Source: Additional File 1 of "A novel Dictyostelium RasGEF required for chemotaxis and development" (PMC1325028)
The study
The authors disrupted the rasGEFM gene in the social amoeba Dictyostelium discoideum and compared mutant and parental cells during starvation-induced development, including cAMP signalling, gene expression, cell adhesion and behaviour in a cAMP gradient.

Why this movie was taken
It shows the parental wild-type strain AX2, the control for companion movies of the mutant. Cells were starved for 5 hours in shaken suspension (label "ax2 t5"), placed on a glass-base dish and exposed to a micropipette filled with 1 mM cAMP, which diffuses out passively. Single panel, DIC (transmitted light), 100x oil objective; no fluorescent markers. The printed clock runs from 16:52:41 to 17:01:40, about 9 min over 110 frames, so about 5 s per frame on average (the methods give a capture interval of 0.66 s; the movie appears to be subsampled). "72H" is probably a video recorder setting, not a starvation time. No scale bar.

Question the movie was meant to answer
How do the shape, protrusions, movement and cell-cell contacts of starved wild-type cells behave over time around a cAMP-filled micropipette?

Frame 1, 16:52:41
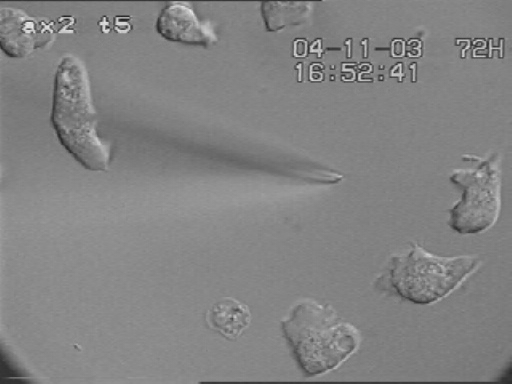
These are starved *Dictyostelium* amoebae, cells that stop feeding and become able to aggregate by following cAMP. From other work, after about 5 hours of starvation they carry cAMP receptors (mainly cAR1) on their surface. Through G proteins, Ras and PI3K, these receptors bias actin assembly toward the side sensing more cAMP, while myosin II contracts the rear and flanks. The cells also make and relay cAMP, and their adhesion proteins let them join head to tail into streams. The micropipette stands in for an aggregation centre, leaking a gradient that should be steepest near its tip, and AX2 shows the normal response against which the rasGEFM mutant is judged.

At this moment the cells are mostly separate and unevenly polarised. One cell beside the pipette shaft is elongated, with a clear, organelle-poor end angled toward the tip side, probably an actin-rich leading edge. The cell below the tip spreads a clear lobe roughly toward it, while those to the right are broad and irregular, with ruffles, thin projections and, in one, a tapered end. A small cell remains round, and a few cells touch at the far edge. Some orientation toward cAMP is plausible, but a single frame cannot show movement or when exposure began.

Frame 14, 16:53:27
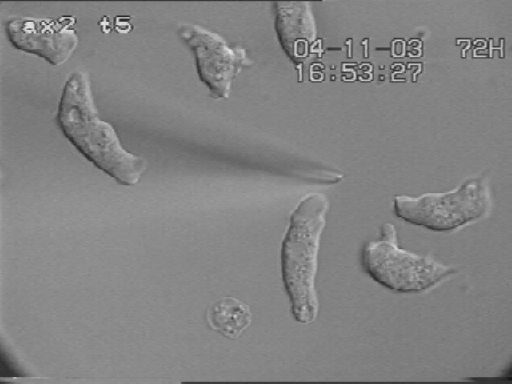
The amoebae are now converting their uneven polarity into directed migration: cells on several sides of the pipette push their fronts toward the tip, which a local cAMP gradient explains better than random wandering. The cell below the tip responds most strongly. It gathers its broad, lobed edge into one clear, organelle-poor pseudopod, narrows, and carries its front almost to the tip in 46 s, with its rear following more slowly. Actin assembly probably drives that front, while myosin II suppresses side lobes and pulls in the rear. A large vacuole at its flank shrinks and disappears early on, perhaps a contractile vacuole emptying.

The upper right-hand cell swings its leading end toward the tip. Its lower neighbour turns by replacing frontal ruffles with a new pseudopod as its tapered tail shortens. The cell by the shaft mainly extends its front, and the upper cell advances but still sprouts side projections. The round cell stays put, so responsiveness varies.

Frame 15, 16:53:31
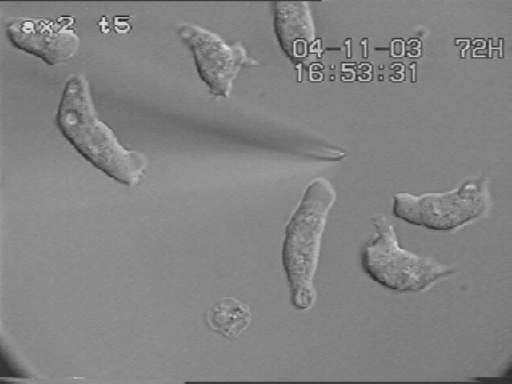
The leading cell is now moving its whole body along: its rear advances about as far as its front, roughly a tenth of a body length in 4 s, so protrusion and rear retraction are closely coupled. This updates the earlier picture of a lagging rear. Myosin II probably squeezes the narrowed, knob-like tail forward while actin sustains the single clear front. The pipette tip was withdrawn during this interval, widening the gap to the cell, which keeps advancing with its front leaning slightly toward the new tip position. That lean is too small and too early to prove re-sensing; persistence would also explain it.

The cell by the shaft pushes out a smooth, organelle-free lobe on the pipette-facing side of its front, either an actin-driven pseudopod or a bleb, which DIC cannot separate. The lower right-hand cell lengthens its new pseudopod while keeping its tapered tail, so here protrusion still precedes body movement. The round cell remains unresponsive.

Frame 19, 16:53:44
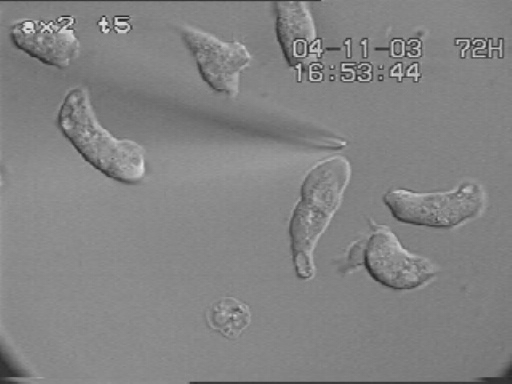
The leading cell is now steering as well as advancing. The source slides a little farther away until 16:53:33 and then holds still. The cell's front bends further toward it, closing somewhat more than half of the gap, while its rear follows by about as much, roughly a quarter of a body length in 13 s. The growing lean strengthens the case for re-sensing the shifted tip. Granular cytoplasm streams into the formerly clear front, leaving a shallow waist behind it, probably because cortical contraction drives the cell body into the space the pseudopod opened.

The cell by the shaft enlarges its pipette-facing lobe and organelles enter it, so the protrusion becomes part of the body as the tail pulls in. A rear vacuole fades, perhaps a contractile vacuole emptying.

The lower right-hand cell has not committed to its narrow pseudopod: that extension shrinks to thin projections, and a ruffled lamella spreads from its flank toward the leading cell. Competing fronts, or cAMP from that neighbour, could explain this. The upper right-hand cell advances steadily, whereas the round cell stays put.

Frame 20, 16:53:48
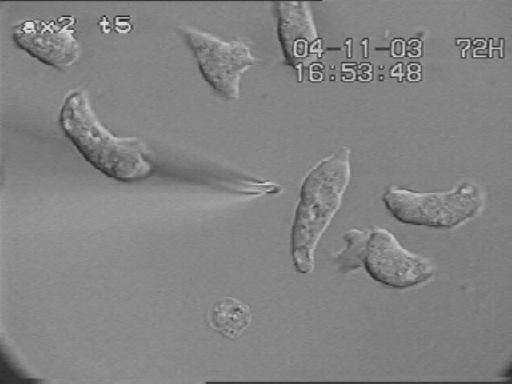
The leading cell has not yet turned, although the cAMP source was moved during these 4 s from ahead of its front to beside its flank. Its broad, rounded front tapers to a narrow point that still reaches toward the old tip position, while its rear keeps advancing. Actin probably still drives that established front, so this is persistence. The taper could mean that the front is losing support as local cAMP falls, or simply that a thin projection is extending. No pseudopod has formed on the flank facing the new tip, which may be too recent for a visible response.

The cell by the shaft develops an angular front edge with a small new lobe, but the shaft now overlaps its front optically, so this reshaping is uncertain. The lower right-hand cell keeps its ruffled lamella toward the leading cell and loses its thin spike, which favours this front among its competitors. The upper cell consolidates a pointed front but keeps its side projections; the round cell remains still.

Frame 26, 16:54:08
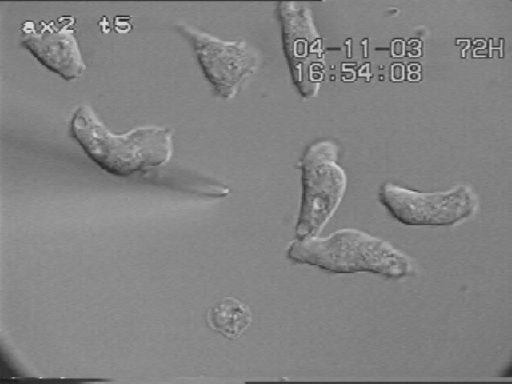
The leading cell now begins to turn by splitting its existing front and selecting one branch. The source is pulled back farther from it by 16:53:52 and has settled by 16:53:58, so the cell must respond to a more distant tip. Its narrow tip broadens into a fork within about 4 s. By 10 s a clear lobe grows on the pipette-facing branch, while the other shrinks into a rounded shoulder. cAMP receptor signalling probably favours actin assembly on that side, though random front splitting could look similar. The turn is only partial. The rear advances much more than the front, shortening the cell, probably through myosin II contraction.

The lower right-hand cell turns its ruffled lamella into a full front: granular cytoplasm fills it as it reaches and touches the leading cell's tail. This could be the start of head-to-tail following, but the pipette lies in a similar direction, and contact does not prove adhesion.

The cell by the shaft abruptly expands a clear sheet, which organelles enter within seconds; it points beside the withdrawn tip, not straight at it. The two cells at the upper edge nearest the clock and the label advance, whereas the round cell stays still.

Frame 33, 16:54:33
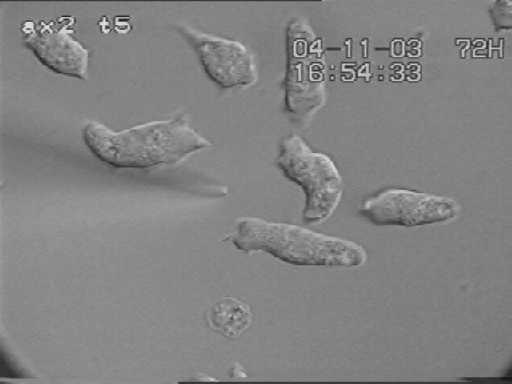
The leading cell turns further by handing its front to a pipette-side branch. A lobe grows there within about 7 s, sharpens into a thin projection, then fills with granular cytoplasm as the opposite shoulder becomes the outer flank. The body curves and the tail swings outward. Probably actin assembly is favoured nearer the cAMP source while myosin II restrains the losing side, but the new front still points obliquely past the tip.

The lower right-hand cell moves fastest, nearly half a body length in 25 s. It slides past the leading cell's tail and separates instead of following, so the earlier contact now looks like a passing touch on a shared route. Its blunt front gives way to ruffles and thin projections.

The cell by the shaft spreads a clear sheet beside a slender spike, then advances a pointed front along the shaft without turning to the tip. The right-hand cell straightens and advances, and the one beneath the clock extends a clear front. The upper cell reshapes with little net progress; the round cell stays inactive.

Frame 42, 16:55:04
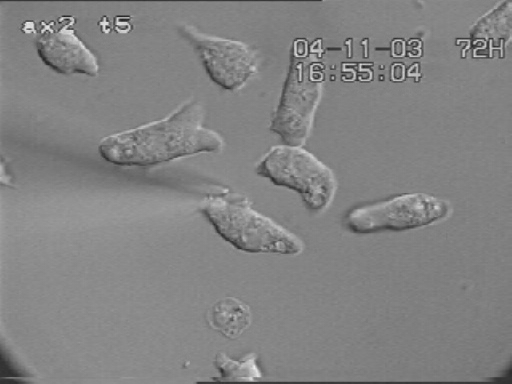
The cell formerly at lower right completes its approach: its front reaches the pipette tip within about 21 s, then stalls there. Before arrival it holds two protrusions. The tip-side one clears and advances, while the opposite triangular one is reabsorbed into the flank, as expected if cAMP favours the nearer front. The rear catches up and shortens the cell, and ruffles persist around the tip, suggesting that actin keeps working without net travel once the cell reaches the source.

The leading cell finishes its turn: its old front withdraws, and a small rounded knob, bleb or pseudopod, appears on the tip-facing side and is succeeded by a broad, spiky front. The cell beneath the clock advances to touch its back; converging routes could explain this without adhesion.

The cell by the shaft keeps two rival fronts, a spreading sheet and a rounded lobe, while its tail pulls in. The right-hand cell extends a clear pseudopod that veers below the tip, perhaps toward its neighbour's path. The round cell remains unresponsive.

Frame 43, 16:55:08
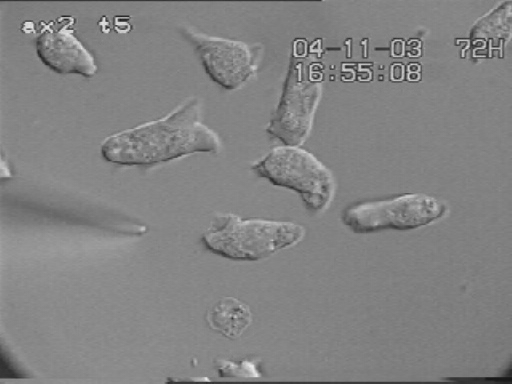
The source moves again within these 4 s, so the cells face a new gradient. The tip is drawn away from the cell that had reached it and now lies ahead of that cell and to its side. This cell swings its front end toward the new position while its rear stays nearly in place, and its outline becomes broad and blunt, with a ruffled remnant where it had met the tip. A pivot this quick is not clearly chemotactic: the departing pipette may have dragged an attached front. New protrusion toward the tip would be the better evidence.

The other cells mostly continue on old polarity. The leading cell extends its spiky front slightly further, and the right-hand cell advances as its clear pseudopod broadens. The cell by the shaft keeps both fronts, although they now point away from the source; its tail still retracts, and the tip-side lobe becomes sharper. The upper cell spreads a clear sheet from its flank, not aimed at the tip. The round cell is unchanged.

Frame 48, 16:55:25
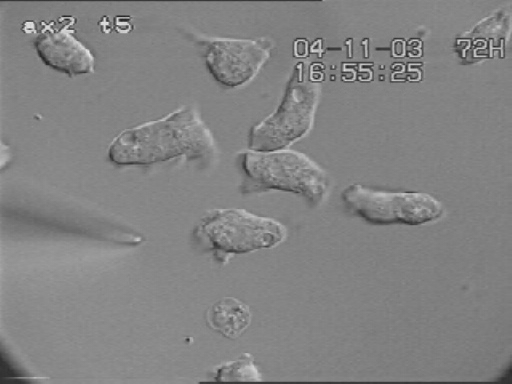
Three cells now rebuild their fronts toward the moved source, which settles after a last small shift. The cell that had reached the tip answers first: within 3 to 7 s it pushes a small projection straight at the new tip position, then widens it into a ruffled front. That new protrusion supports active re-sensing over simple dragging. It advances slowly and its rear gains more ground, shortening it. The cell beneath the clock grows a clear lobe on one side of its front over about 7 s. Granular cytoplasm fills it, bending the body tipward, while the leading cell replaces its spiky front with a broad edge and, latest of all, a thin sheet angled toward the tip. Local actin assembly probably drives these turns. Contact between these two persists but slides forward until the fronts lie nearly level, so they migrate side by side rather than in file.

The cell by the shaft stalls, as its rival fronts flatten into one ragged edge and its tail keeps retracting. The right-hand cell swings its front toward the leading cell's tail, perhaps sensing cAMP released there, or merely exploring.

Round vacuoles become distinct toward the rear of three cells, probably contractile vacuoles filling. The round cell remains inactive.

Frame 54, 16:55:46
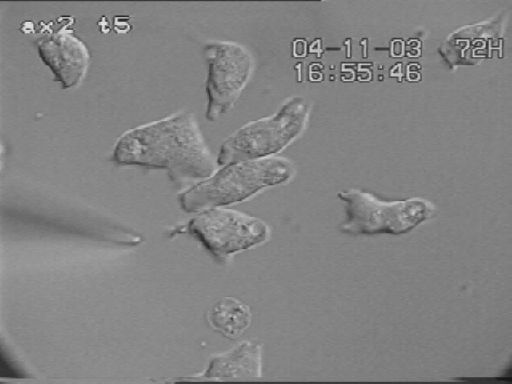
The cells now converge on the stationary pipette, as expected if a steady gradient lets each settle on a tip-side front. The leading cell turns fastest: its thin sheet swells within about 11 s into a clear pseudopod, probably built by actin, then granular cytoplasm fills it. Its bent tail rounds and pulls in, straightening the body obliquely tipward. It overtakes the cell beneath the clock, which bends the same way through a smaller front lobe; they stay flank to flank.

The upper cell finally polarises, narrowing behind a new tip-side projection as its sheet and side extensions withdraw. The shaft cell spreads its tip-side corner until it meets the leading cell's front, so it is redirecting rather than stalled. The cell nearest the tip extends a thin, ruffled projection while mainly its rear advances.

The rear vacuoles of the shaft cell and the cell beneath the clock shrink or fade, consistent with contractile vacuoles emptying. The right-hand cell's front splits into two corners with little progress; the round cell stays inactive. Crowding and contact do not yet establish adhesion.

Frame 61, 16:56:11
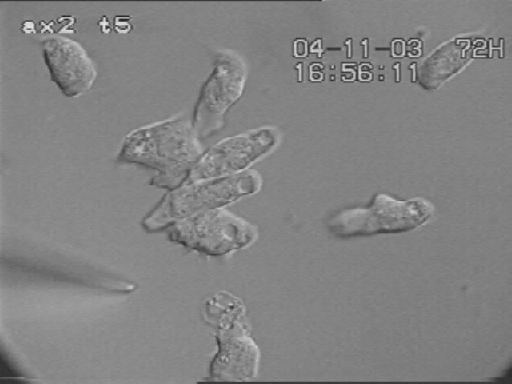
The amoebae are resolving competing protrusions into single fronts while the source holds still, bringing several together near it. The leading cell pushes a clear, probably actin-driven pseudopod past the cell formerly nearest the tip and almost reaches the pipette by 16:56:07. Its rear keeps pace. That overtaken neighbour loses its thin projection and stays ragged, advancing little. In the last 4 s the tip is moved away, and the leading front still points near its old position, so no turn is evident yet.

The cell beneath the clock straightens and slides between the leading and shaft cells. The shaft cell's tip-side corner becomes a ruffled lobe, while the upper cell replaces a narrow projection with a clear lobe that reaches the shaft cell. The right-hand cell extends one front corner as the other becomes a flank hump. Crowding toward a shared source could explain these contacts without adhesion.

A cell from the lower edge meets the round cell, which deforms and shifts slightly, perhaps passively. Distinct rear vacuoles in the leading and overtaken cells are probably filling contractile vacuoles.

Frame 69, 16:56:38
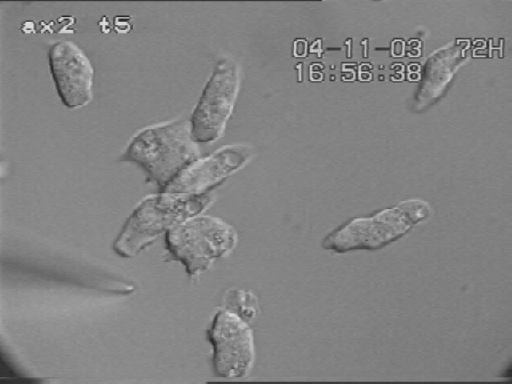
With the source now still, the leading cell re-aims at it by replacing its front rather than swinging the old one. The narrow pseudopod aimed at the former tip position collapses into a small ruffled knob within 10 s. A rounded clear lobe then swells from this region, lengthens tipward by 16:56:34 and fills with granular cytoplasm as the rear advances. This delayed turn fits cAMP-biased actin assembly, although a bleb could have started the lobe.

The overtaken neighbour also gathers its ragged front onto the side toward which the source moved, though it points wide of the tip rather than at it. Its rear vacuole fades, consistent with a contractile vacuole emptying. The cell beneath the clock slides up behind the leading cell until they overlap, now more in file than side by side; whether they adhere is still unclear. The shaft cell loses its ruffled lobe and barely advances.

Granular cytoplasm fills the clear fronts of the upper and right-hand cells, and the latter loses its flank hump. The cell from the lower edge advances and pushes the round cell aside, supporting passive displacement.

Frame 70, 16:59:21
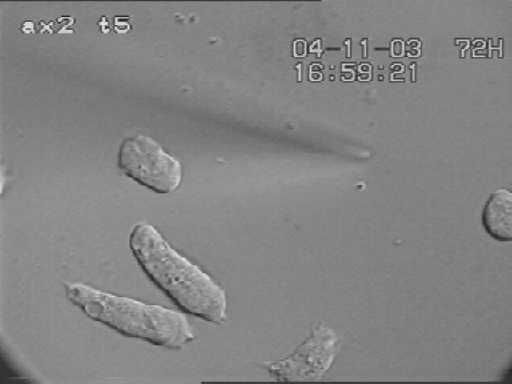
The amoebae now visible appear to be a different group beginning a new trial, because nearly three minutes separate the frames, the pipette and surrounding debris are rearranged, and no cell can be matched to the earlier cluster. Its absence is therefore not evidence that those cells let go of one another or dispersed, and their adhesion remains unresolved.

These cells are well separated, and most are not aligned on the tip, so their polarity probably predates this source position. Two are strongly elongated. One has a tapered, vacuole-bearing end, probably its rear, where contractile vacuoles often sit, and a broad, clearer opposite end with small projections, probably an actin-supported front. That axis passes wide of the tip. Its neighbour lies across the tip direction, with no certain front. A compact, smooth cell lies below the shaft. Only the cell at the lower edge extends ruffles roughly tipward above a thin trailing projection, which might be early orientation or chance. This single view of them cannot establish migration.

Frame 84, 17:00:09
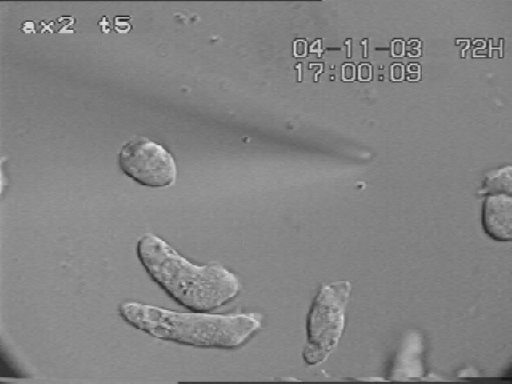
Three of these amoebae now show migration, and the stationary cAMP source probably biases their turns. The elongated neighbour, whose polarity was uncertain, reveals its front: a small tip-side corner appears there by 16:59:37, then swells within about 15 s into a rounded lobe that granular cytoplasm fills. The body bends around it while the tail advances only slightly, consistent with local actin assembly or an initial bleb.

The vacuole-bearing cell advances almost half a body length, confirming its tapered end as the rear. Its front first hooks away from the tip, then loses the hook and forms a squared edge with a tip-side corner, so a misdirected protrusion is discarded. It slides along its neighbour; adhesion is unproven. Its rear vacuoles change size, perhaps through contractile vacuole filling and emptying.

The lower-edge cell travels roughly tipward, strengthening the case for early orientation. It extends a transient spike, then a blunt front. Another cell begins to enter from the lower edge from about 16:59:37; it is blurred while the others are sharp, so its front is probably raised off the glass. The compact cell rounds slightly but stays put.

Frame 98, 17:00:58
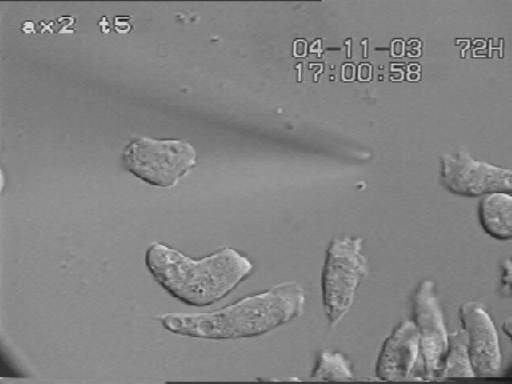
The cAMP source is now drawing in amoebae from several directions, which shared attraction to the still pipette explains better than random wandering. At least four more cells enter from the lower edge beside the blurred one, most with fronts pointing roughly tipward. They travel closely packed, and the blurred front reaches farthest while overlapping its neighbours, so some cells probably climb over others; whether they adhere as a stream is unclear.

The vacuole-bearing cell turns by growing a clear lobe on its tip-side flank within about 18 s. Granular cytoplasm then fills it, bending the cell as its tail follows and it slides ahead of its neighbour, which sharpens its own tip-side front. The cell at the right edge first sends a hooked projection around its rounded companion, then replaces it with a broad, ruffled front facing the source. This fits actin assembly shifting to the better-placed side.

The isolated cell below the tip advances about half a body length, front and rear together, while spikes come and go. The compact cell is no longer inert: it spreads by 17:00:27 and forms a tip-side corner, an early sign of polarity, though it barely travels.

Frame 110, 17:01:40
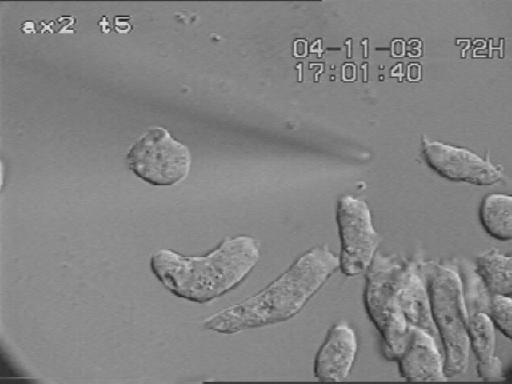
The amoebae are now converging on the still source as a broad, packed front, where cAMP attraction and crowding probably act together. In the lower group, the flanking cells catch up with the foremost one, levelling their ruffled leading edges. Some fronts blur and overlap, so they may be lifting off the glass or climbing over neighbours. Another cell follows at their tails. Contacts last through the advance, which favours adhesion without proving it.

The isolated cell discards a side spike, which becomes a flank corner, and settles on one blunt front as its rear keeps pace. The vacuole-bearing cell curves tipward and touches this cell's tail; its rear vacuoles fade, consistent with emptying. Its bent neighbour mainly re-aims its front while its tail lags. The right-hand cell narrows into a spindle and advances.

The compact cell loses its tip-side corner, rounds up and forms a knob facing the shaft, perhaps a bleb, so its earlier polarity was not sustained.

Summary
Starved AX2 amoebae probably read the cAMP gradient through surface receptors that, from other work, bias actin assembly toward the higher-cAMP side while myosin II contracts the rear. At 16:52:41 the cells were mostly separate and unevenly polarised. By 16:53:27 several were advancing toward the tip, the strongest responder with a single clear front. The source then moved four times (starting about 16:53:31, 16:53:48, 16:55:08 and 16:56:11). After the small first move the leading cell simply bent its advancing front. After the larger ones, cells mostly kept their old polarity at first, and responders made a first tip-side protrusion after roughly 3 to 17 s: a front forked or a clear lobe swelled on the tip side, granular cytoplasm filled it, and the tail followed. Completing a turn could take more than a minute (16:53:48 to 16:55:04). One cell reached the tip by 16:55:04. Five cells had packed together near the source by 16:56:38, while a small round cell never migrated and was only pushed aside. After a gap (16:56:38 to 16:59:21 is not shown), apparently different cells were converging on a still pipette by 17:01:40, many abreast in a dense group.

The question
The movie answers this partly. Shape, protrusion and movement are clear: responsive cells elongate, make competing protrusions, settle on one main front and move toward the source, re-aiming when it shifts (16:53:48 to 16:55:04, 16:55:08 to 16:56:38). Speed and responsiveness vary between cells. Contacts are frequent near the source (16:56:38, 17:01:40). Some are passing touches, as at 16:54:33, whereas those in the late group last through the advance, but shared attraction and crowding could explain them, so adhesion is unproven. The gradient is not visible, there is no cAMP-free pipette control, and the gap hides what the first cluster did. In the companion movie of the unpulsed mutant, cells beside a pipette that stays still for almost 9 min remain broad and many-fronted and do not converge on it, so a pipette alone does not gather cells. That movie is titled 5 h but its label reads t8, so its timing may not match.

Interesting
1. Cells usually turn by forking or replacing a front, not by reversing the whole cell (16:53:48 to 16:54:33, 16:56:11 to 16:56:38). In other work with shallow gradients, most new pseudopods split from an existing one, cAMP hardly changes how often they split but biases where they go, and of two rival pseudopods the better aimed one tends to be kept [PMC2729408]. cAMP may likewise select among branches here. I am fairly sure of the pattern, less of the cause. Scoring branch position and survival after each move of the source, against sham moves of a cAMP-free pipette, would test this in the steeper gradient.

2. Smooth, clear lobes swell before granules enter them (16:53:31, 16:56:38, 17:00:09). From other work, cells under buffer mostly use pseudopods, which expand steadily, whereas blebs are rounded and expand abruptly [PMC7007555]. Growth over about 10 to 15 s in several lobes therefore favours actin-driven pseudopods, but frames about 3.5 s apart cannot exclude a bleb at the start. Imaging an F-actin reporter with a membrane marker at subsecond intervals, and inhibiting myosin II or Arp2/3, would separate them.

3. Neighbours exposed to the same pipette respond differently: the round cell stays inactive until displaced, and the later compact cell polarises briefly, then rounds up (17:00:27 to 17:01:40). They may differ in developmental stage, health or attachment. Confidence in the difference is high, in any explanation low. A cAR1 reporter, a viability dye and uniform cAMP stimulation could test these.

